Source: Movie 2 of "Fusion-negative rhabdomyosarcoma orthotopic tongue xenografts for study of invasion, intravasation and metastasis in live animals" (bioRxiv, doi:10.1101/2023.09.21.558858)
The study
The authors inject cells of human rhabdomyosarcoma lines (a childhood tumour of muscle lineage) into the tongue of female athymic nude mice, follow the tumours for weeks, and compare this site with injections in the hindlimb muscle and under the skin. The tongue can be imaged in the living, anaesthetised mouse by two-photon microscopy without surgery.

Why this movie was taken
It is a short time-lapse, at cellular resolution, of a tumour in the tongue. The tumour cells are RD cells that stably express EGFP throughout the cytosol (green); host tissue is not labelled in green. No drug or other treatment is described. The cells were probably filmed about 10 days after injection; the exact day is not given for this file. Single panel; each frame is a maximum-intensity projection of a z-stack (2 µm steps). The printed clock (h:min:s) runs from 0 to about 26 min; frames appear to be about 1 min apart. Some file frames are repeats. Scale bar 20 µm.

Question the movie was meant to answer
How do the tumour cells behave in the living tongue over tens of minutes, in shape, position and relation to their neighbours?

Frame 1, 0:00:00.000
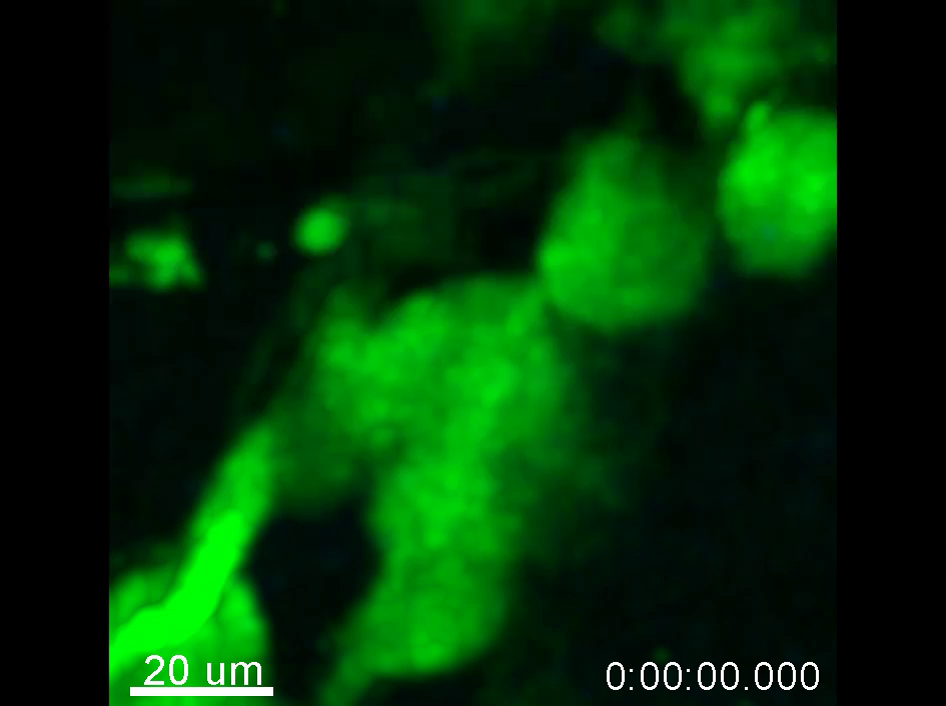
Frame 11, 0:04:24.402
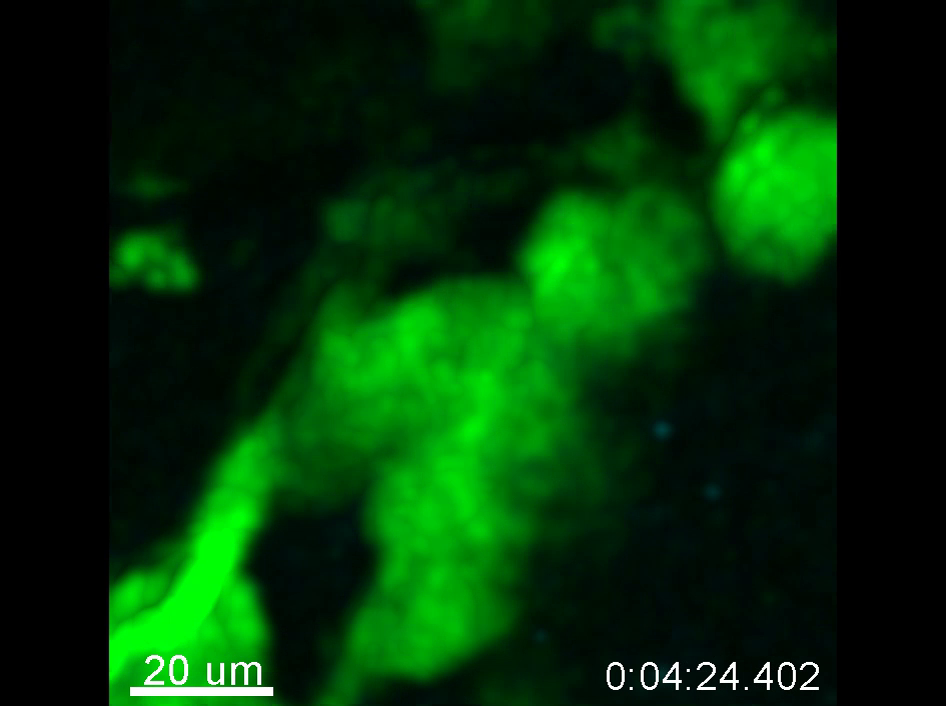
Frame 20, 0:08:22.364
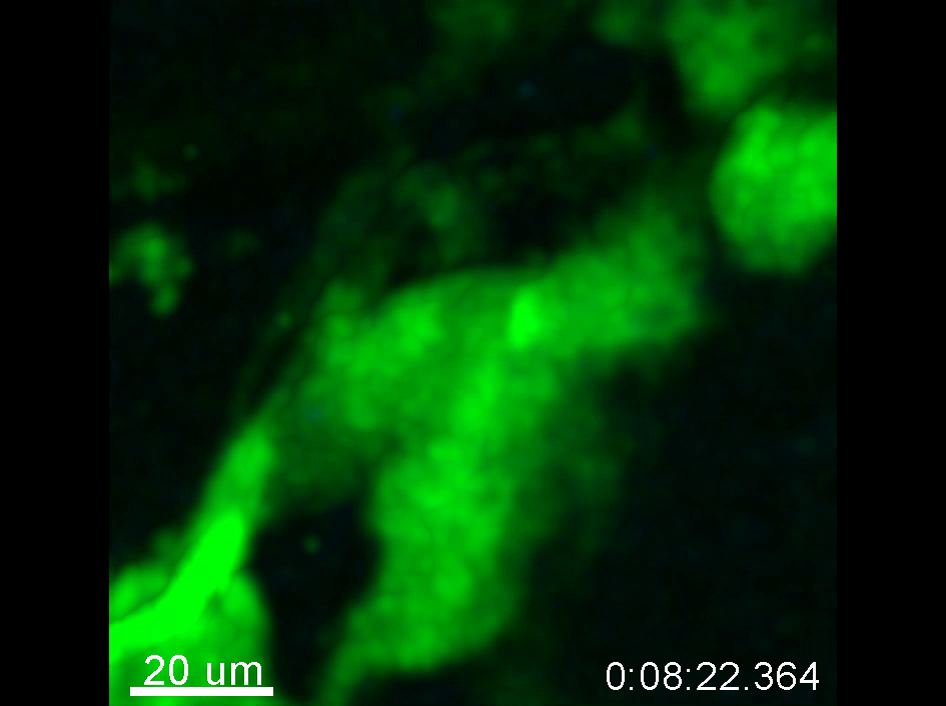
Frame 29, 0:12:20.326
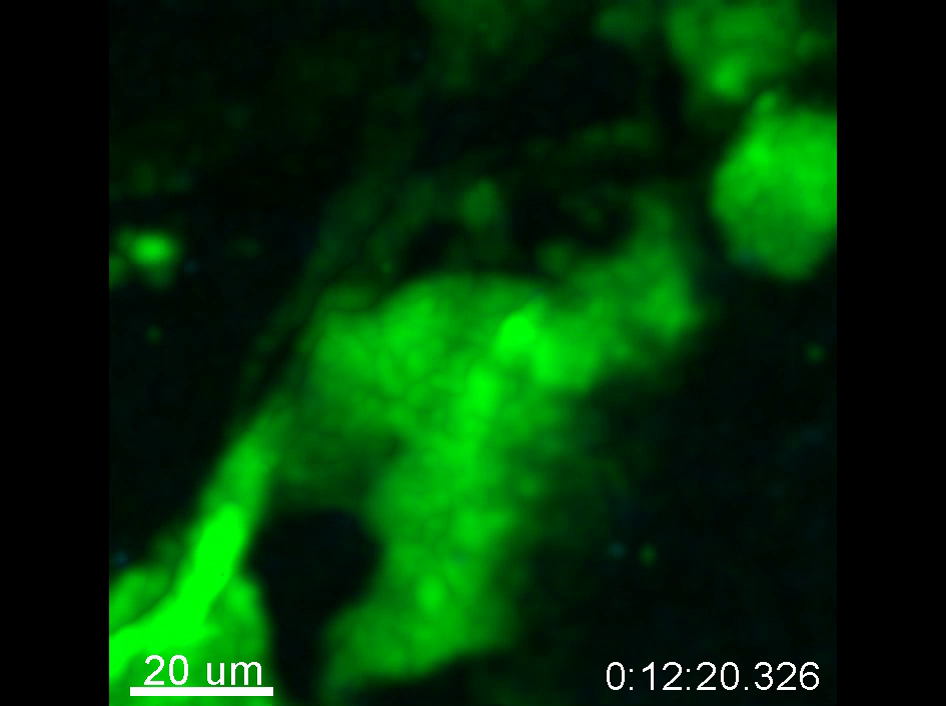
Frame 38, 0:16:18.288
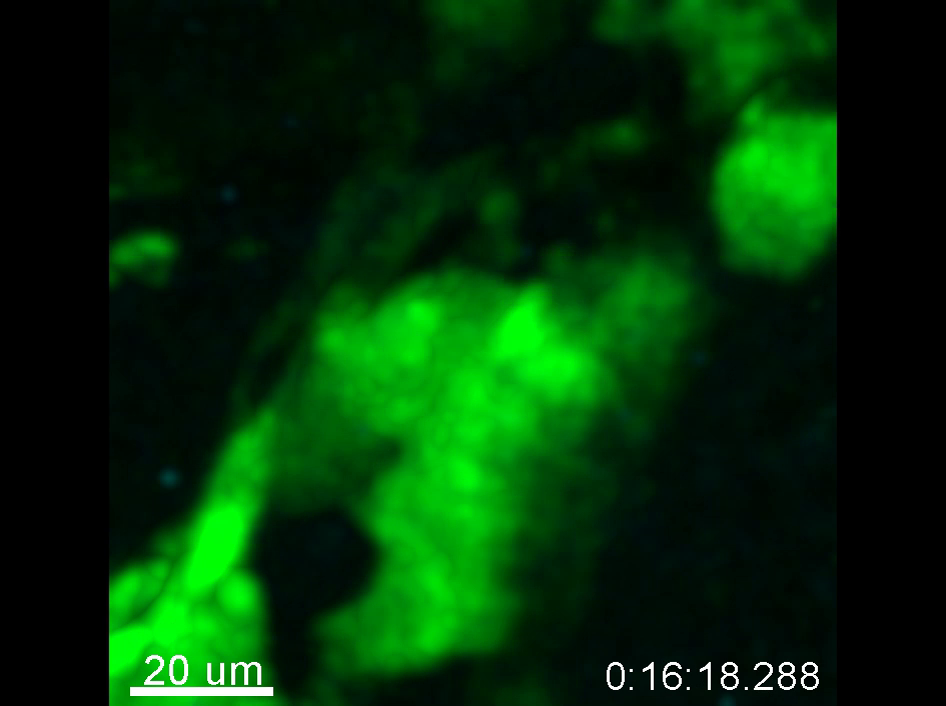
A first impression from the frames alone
A rounded tumour cell joins the central mass within about 26 minutes in the living tongue, consistent with live tumour cell-cell fusion. Frames: a dim cleft separates two equally bright bodies at the start. It is lost at about 6 min, the cell's own outline is largely lost by about 18 min, and the mass ends as one dome. My earlier measurements put the cell's side down about two thirds, the mass's side up nearly a fifth and their sum changed by about 2%. Knowledge: myogenic cells can fuse, and a rhabdomyosarcoma line can form multinucleated myotube-like cells. Inference: the balance fits cytosol joining the mass better than the cell sinking out of the stack. Because the projection is a maximum and not a sum, the balance supports fusion without proving it. The untouched round neighbour shows the event is local.

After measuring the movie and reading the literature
Apparent tumour-cell fusion, already reported and not proven
In one filmed event a round muscle-tumour cell in a living mouse tongue seems to merge with a larger green mass, as the authors already report as fusion, but a dim body partly set off by a reopened dark gap remains at the end, so the flattened one-colour movie cannot tell fusion from an intact cell changing shape and overlapping.

The deciding tests cannot be run: there is no raw z-stack, second colour, membrane or nuclear label. What follows concerns one event in one movie; the other five movies opened show none in the frames sampled.

Rhabdomyosarcoma cells belong to the muscle lineage, so they could fuse as myoblasts do. The first reader read a round RD-EGFP cell joining a larger mass as consistent with live fusion. This is the declared subject of the movie: the legend says cell-to-cell fusion and Fig. 6C marks this very cell with arrows. The finding is therefore not new.

The change is real. Over 27 distinct time points with little drift, the cell side loses 68% of its projected signal, the mass gains 17%, and the sum changes by -1.5%. The cleft is lost by about 8 min. The one adjacent round neighbour changes by -6%.

Fusion is less secure than it looks. A dim body, more than half its first area, remains to the last frame. A dark gap reopens beside it, clearly on 2 of 4 lines and weakly on a third, although a lower bridge or overlap remains. A remnant sharing cytosol should match the mass in brightness unless very thin; it is less than half as bright (inference). The mass gains 103 um2 of projected area while the cell loses 347. Frame-to-frame loss from the cell does not predict gain in the mass (correlation 0.02). The balance also shifts between about -11% and +17% with assumed gamma and region, and late frames approach clipping.

Some evidence goes against my preferred reading. The edges do not blur as the cell dims, so simple sinking out of focus is unsupported, and the balance does not depend on where the dividing line is put. The near shoulder of the mass brightens first and its left part later. The brightest patch shifts from the cell to the junction, with a break at frame 15. Strap cells with several nuclei occur in these tumours. Fading objects elsewhere and the brightening cell of Movie 5 proved to be poor controls, because they also move sideways.

I narrowly favour an intact cell reshaping and overlapping the mass (about 40%) over fusion or transfer (about 38%), with damage or leakage at about 15%. This is close to undecided. The original z-stack would test it first; two-colour mixing, as used in breast tumour xenografts and cultured myoblasts, would settle it. Separately, the Fig. 6C and movie scale bars disagree about twofold.

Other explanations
1. Fusion with cytosol transfer, complete or leaving a remnant: about 38%, nearly equal to the preferred reading. For: local contact, cleft lost by about 8 min, ordered gain in shoulder then left, balance stable to the dividing line, brightest patch on the cell at frames 4-13 and at the junction in frames 17-38, multinucleated strap cells in the same tumour type at this site. Against: remnant and reopened gap, area mismatch, uncoupled steps, gain spread over about 15 min, slow for free EGFP through a wide pore (inference). The patch is not followed continuously: the maximum is elsewhere at frame 15.

2. Cell damage, blebbing or EGFP leakage: about 15%. For: small round beads beside the cell in frames 29-42, dimming without blur, a body left behind. Against: does not explain the mass gain. No death marker.

3. Engulfment or other partial transfer: about 5%. Untestable here.

4. Display, focus or repeat-frame artefact: about 2%. For: near-clipping. Against: neighbour -6% and lower-left cells -1%, little drift, no blur.

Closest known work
Nearest: source preprint 10.1101/2023.09.21.558858 (opened). Same movie, same event, same claim. Nothing in the first reader's finding is left as new; my additions are the remnant, the reopened gap and the limits of the signal balance.
PMC4844647 (opened): EGFP and mCherry SKBR3 breast tumour cells in mice, 6.47% dual-labelled cells with raised DNA content. Same: tumour-tumour fusion in a xenograft. Differs: sorted endpoint, two colours, not filmed, not muscle lineage.
PMC8693863 (opened): time-lapse of mouse myoblasts joining myotubes in culture, with membrane GFP and cytoplasmic DsRed mixing. Same: a mononucleated cell joining a larger myogenic body. Differs: normal myoblasts in vitro, with the markers missing here.
PMC6406489 (abstract only): rare stromal/breast cancer hybrids in mice, two colours.
PMC12854672 (abstract only): myoblast fusion in regenerating mouse muscle.

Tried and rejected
Signal balance as proof of fusion: insensitive to the dividing line but sensitive to gamma and mass region.
Simple sinking out of focus: not supported, edges do not blur.
Step-wise coupling of loss and gain: absent, 0.02, against transfer but noise-limited.
Other fading objects and Movie 5 as clean controls: withdrawn, because lateral movement contributes.
Drift, repeated frames and general brightening: excluded as causes.
Bright-patch tracking: suggestive only, interrupted at frame 15.
Literature search for another filmed rhabdomyosarcoma fusion event: none found in a limited search.

